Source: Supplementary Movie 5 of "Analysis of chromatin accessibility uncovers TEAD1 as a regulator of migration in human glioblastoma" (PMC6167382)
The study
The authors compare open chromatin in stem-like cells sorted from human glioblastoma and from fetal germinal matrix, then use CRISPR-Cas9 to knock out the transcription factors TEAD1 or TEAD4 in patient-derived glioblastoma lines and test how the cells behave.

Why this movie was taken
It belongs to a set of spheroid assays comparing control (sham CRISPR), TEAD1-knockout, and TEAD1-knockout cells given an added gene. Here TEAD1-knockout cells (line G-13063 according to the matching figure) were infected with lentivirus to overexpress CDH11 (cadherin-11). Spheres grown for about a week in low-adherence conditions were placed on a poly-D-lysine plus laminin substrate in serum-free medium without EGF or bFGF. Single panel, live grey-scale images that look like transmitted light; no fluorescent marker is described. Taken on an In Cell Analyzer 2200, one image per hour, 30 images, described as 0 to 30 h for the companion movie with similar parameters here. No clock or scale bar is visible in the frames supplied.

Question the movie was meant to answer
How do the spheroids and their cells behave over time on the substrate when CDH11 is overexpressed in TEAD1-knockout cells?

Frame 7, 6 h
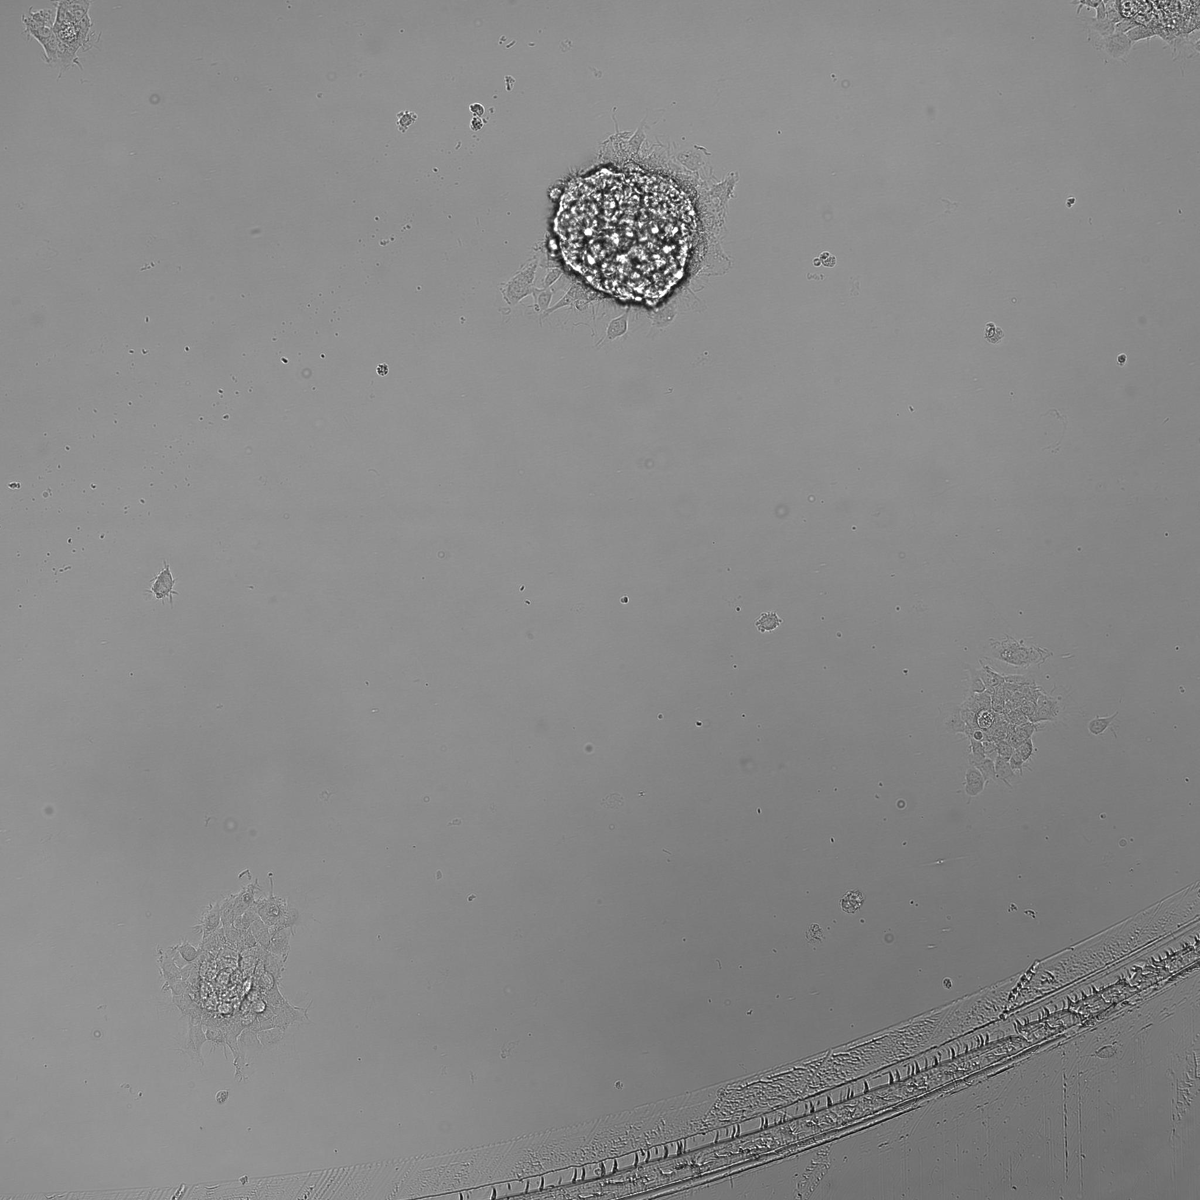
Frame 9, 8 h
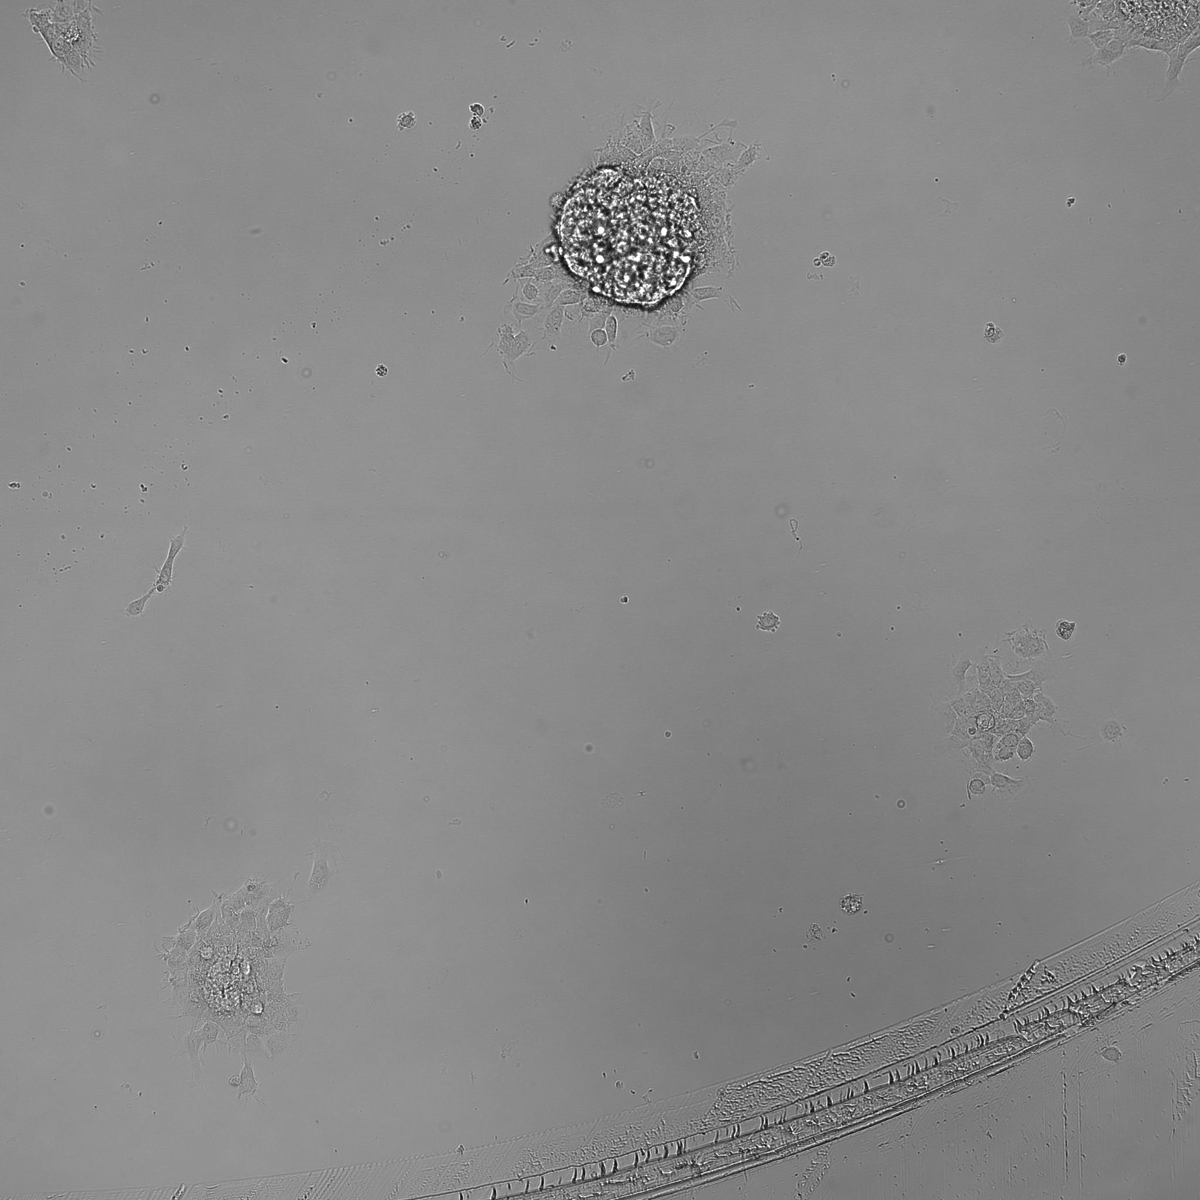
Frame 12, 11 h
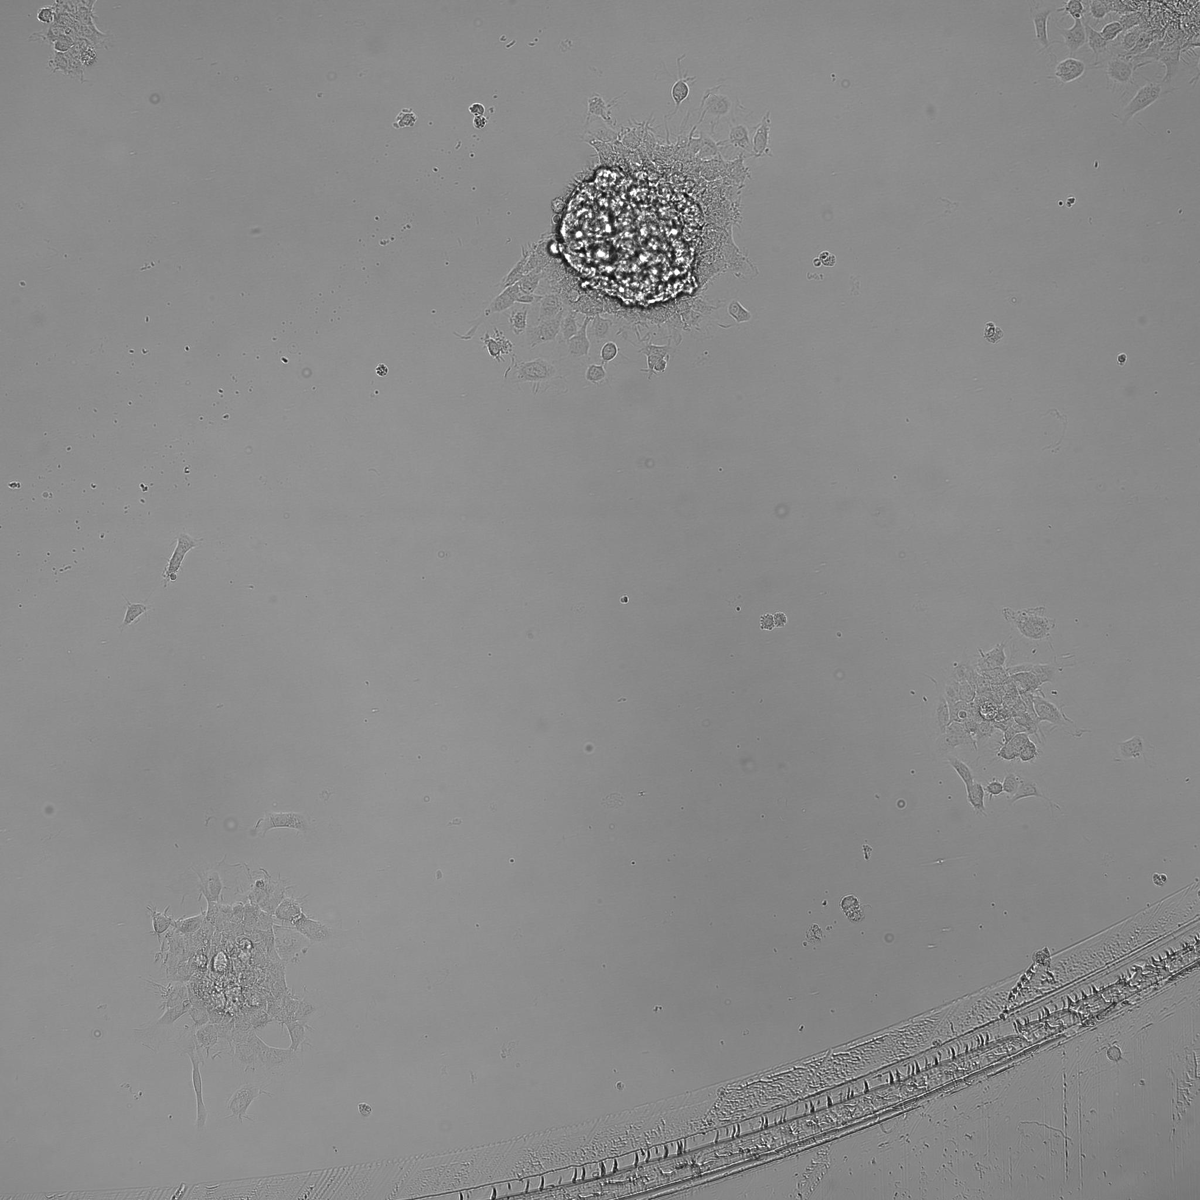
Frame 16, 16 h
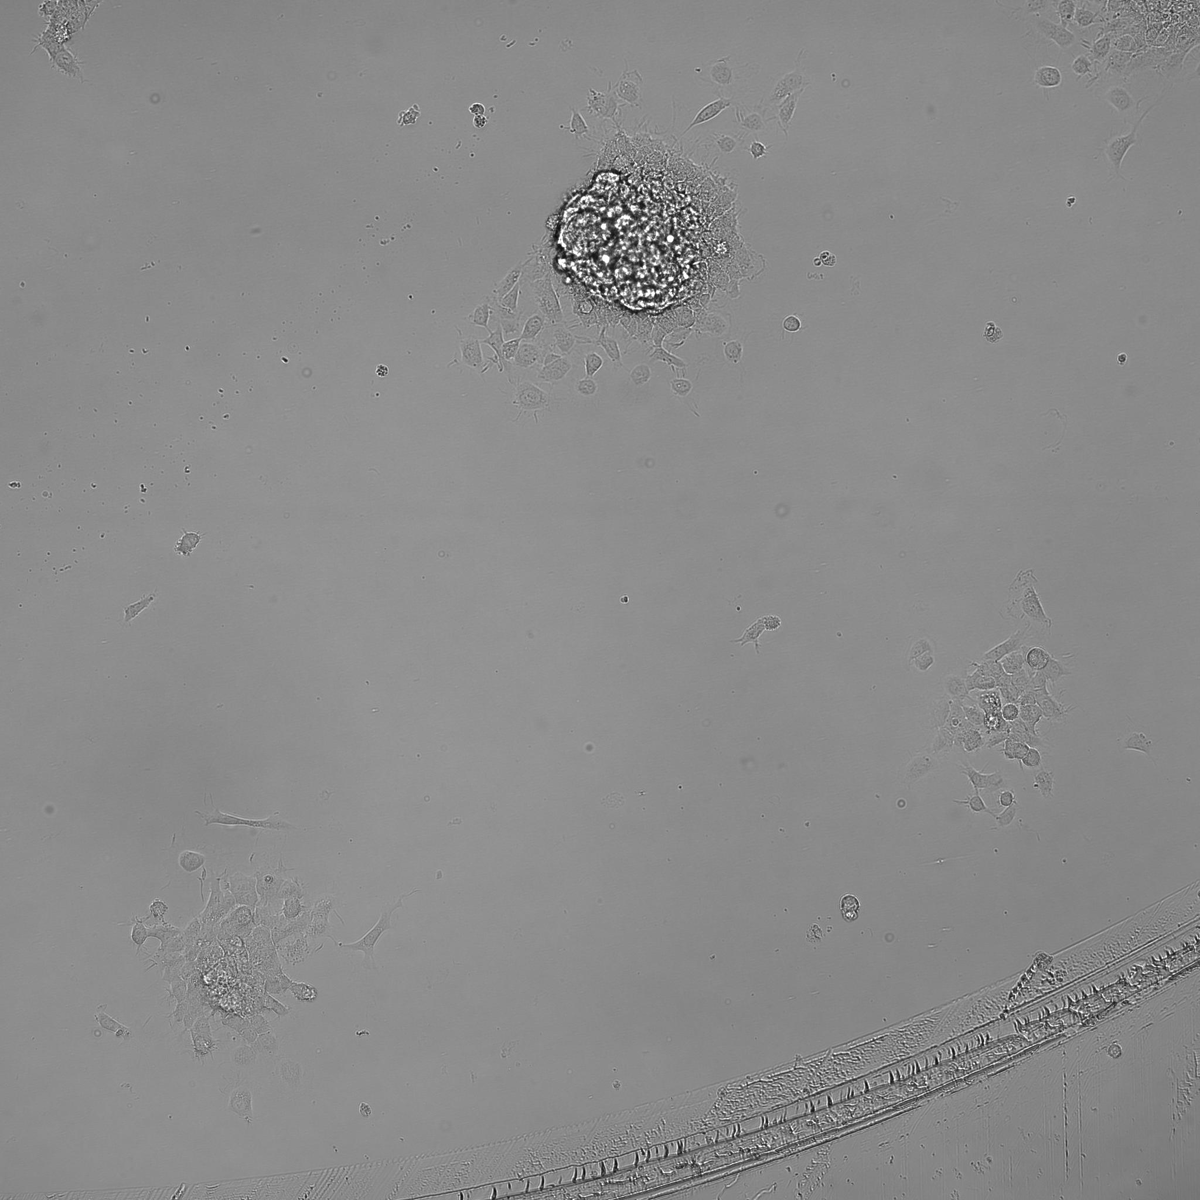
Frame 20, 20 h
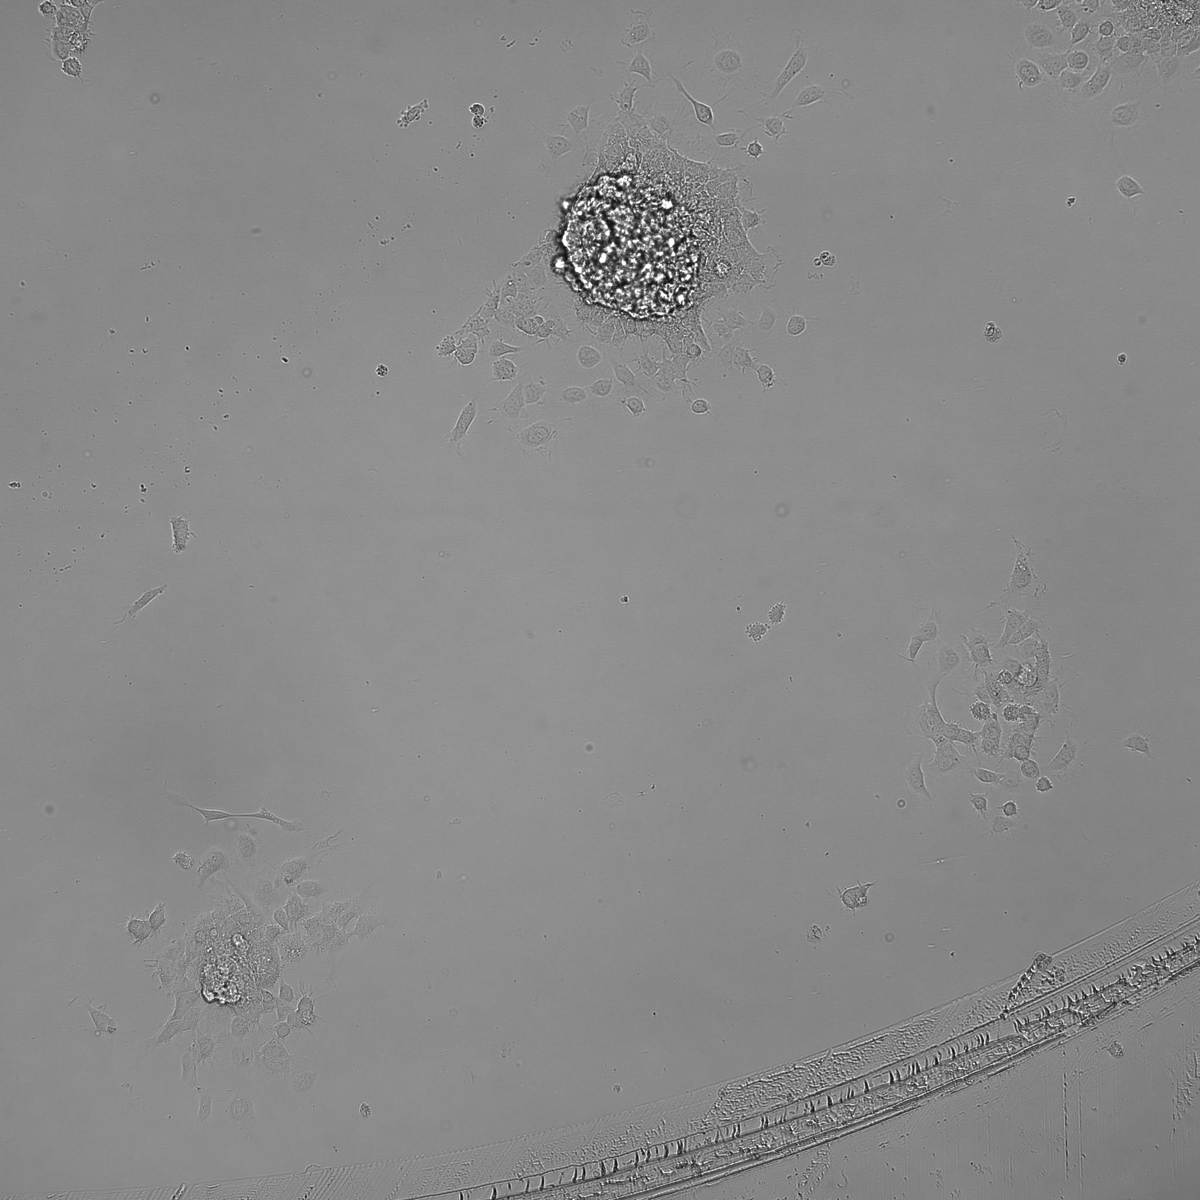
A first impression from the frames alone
A detached scout cell moves outward for about six hours, then parks while still well spread for about 18 h. Seen: after its strand to the island breaks (5-6 h), this cell steps outward at each hourly image until about 12 h, then stays within about a cell's width until 30 h. It keeps a thin, angular, spread shape throughout, so it does not stop by losing grip or rounding up. The notes report its escape but not its arrest. Inference: outward polarity may be set by contact with neighbours, or by something they release, and then decay with distance or time. Contact inhibition of locomotion is known to push freshly separated cells apart and needs cadherin engagement in some cell types, so CDH11 could supply the initial kick. Adaptation to the substrate or exhaustion of a growth-factor carry-over could look alike. This is one cell, positions are judged by eye, and field shifts are largest in the first hours.

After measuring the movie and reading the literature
A cell leaving a small clump parks
One tumour cell that broke away from a small clump crawled less than two cell widths in about seven hours and then stayed put for 17 hours while still spread; some freed cells do this and others do not, and cells in the unmodified control can also park, so added cadherin-11 is not needed for the parking.

What could not be tested comes first. Nothing in these movies restarts a parked cell or removes its neighbours' signals, so the cause of the stop is untested, and too few cells could be aligned to their release to establish a rule.

The observation itself holds, for one cell. A small island of CDH11-overexpressing, TEAD1-knockout glioblastoma cells released a cell toward the right edge at 5-6 h. It moved net 60 px in seven intervals, fairly straight (0.86), at about 10 px/h. From frame 13 to 30 its centroid stays within 7 px of one point, for a cell 33 px across. Stage drift is confined to the first frames. It does not round up: area is stable and filopodia continue. It was compact, not angular, early in its run, and the run is under two cell widths.

Do others do the same? Of five scouts looked at in this movie, two run then park, one keeps moving and two are unclear. The second parker, from the left island, slowed after frame 14 and was still by frames 24-30, about 8 h later than the focal cell, which argues against a simple clock or medium effect. The exception, from the same island as the focal cell, was free from about frame 3 and still covered 62 px in frames 13-30, with neighbours close behind.

Is CDH11 needed? Not for parking. In the sham movie three of four cells from a small cluster stay near their positions for 17-18 h. In the AQP4 movie the three reliably tracked cells of a seven-cell seed set have net movement of 7-15 px in 22 h. The preceding run was not measured there, so a CDH11 effect on the run is not excluded. The knockout hardly releases cells.

Is idling general for sparse cells? No. Lone-looking sham cells moved 34-105 px in 12-13 h, and AQP4 and TEAD1 cells moved 38-59 px in 7-9 h. Neighbour distance does not explain the focal cell either: 35-46 px while running, 36-51 px while parked late.

Contact-dependent outward polarity, with poorly polarised single cells, is established in neural crest. Applying it here is inference; ordinary cell-to-cell variation fits as well. The paper measures only area of spread at 30 or 36 h. The result is real, small and of modest interest.

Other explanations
1. CDH11-dependent contact kick: about 8%. For: the line overexpresses CDH11, and cadherin-11 mediates contact inhibition of locomotion in Xenopus neural crest (opening only). Against: parking after separation occurs in sham and AQP4. A CDH11 role in the run itself, rather than the stop, is not excluded, since the run was not measured in other movies.
2. Lost contact or crowding polarity as the specific cause: about 25%. For: known in neural crest; the upper scout that kept moving had cells close behind it. Against: similar neighbour distances while running and parked; lone sham cells move.
3. Clock-time change (medium, coating, growth-factor carry-over) as sole cause: about 10%. For: mitogens are withdrawn. Against: the lower-left scout parked about 8 h later in the same well; the upper scout and the big spheroid's fringe advanced after frame 13.
4. Diffusible signal or self-made gradient: about 15%; no perturbation tests it.
5. Drift or death: under 3%. A local substrate defect cannot be excluded.
Rivals 2 and 4 could each underlie the best explanation, so the figures are not meant to sum to 100.

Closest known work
Nearest opened: PMC2913244 (matching passages): neural crest cells in clusters have contact-dependent outward polarity needing N-cadherin; single cells lack stable polarity and almost stop when protrusions collapse. Same: outward polarity at a cluster edge, weak directionality alone. Differs: neural crest and chemotaxis; here one glioma cell parks for 17 h without losing its protrusions. Left as new: only that description, in a few glioblastoma cells.
PMC3877381 (search opening only): cadherin-11 mediates contact inhibition of locomotion in Xenopus neural crest; supplies the proposed molecule.
PMC4196730 (search opening only): melanoma cells disperse by chemotaxis to a self-made LPA gradient, not repulsion; a rival for outward motion.
PMC4058079 (search opening only): EphA-driven prostate cancer cell-cell repulsion in dispersal and spheroid assays.
PMC6896086 (search opening only): transcriptome of dispersive versus core glioblastoma spheroid cells; arrest after detachment not mentioned in the opening.

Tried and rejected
Automatic tracking of isolated objects in five movies: mostly debris and out-of-focus spots, so pooled speeds were discarded after gallery checks; its real-cell tracks that moved are reported as counter-evidence. Seeded tracks first merged touching AQP4 cells (d and e swapped); retuned thresholds helped, but a, c and g merge or jump and b gave two different end points (net 40 px in a check, 8 px), so these four are not counted. The left-island bottom scout touches neighbours, pauses, then moves 3.8 px/h net late; the top-right scout turns sideways, stops and returns; both scored unclear. The sham left-cell track includes attached debris (deviation up to 29 px). Knockout clusters hardly release cells. TEAD1-rescue islands were too crowded to track.

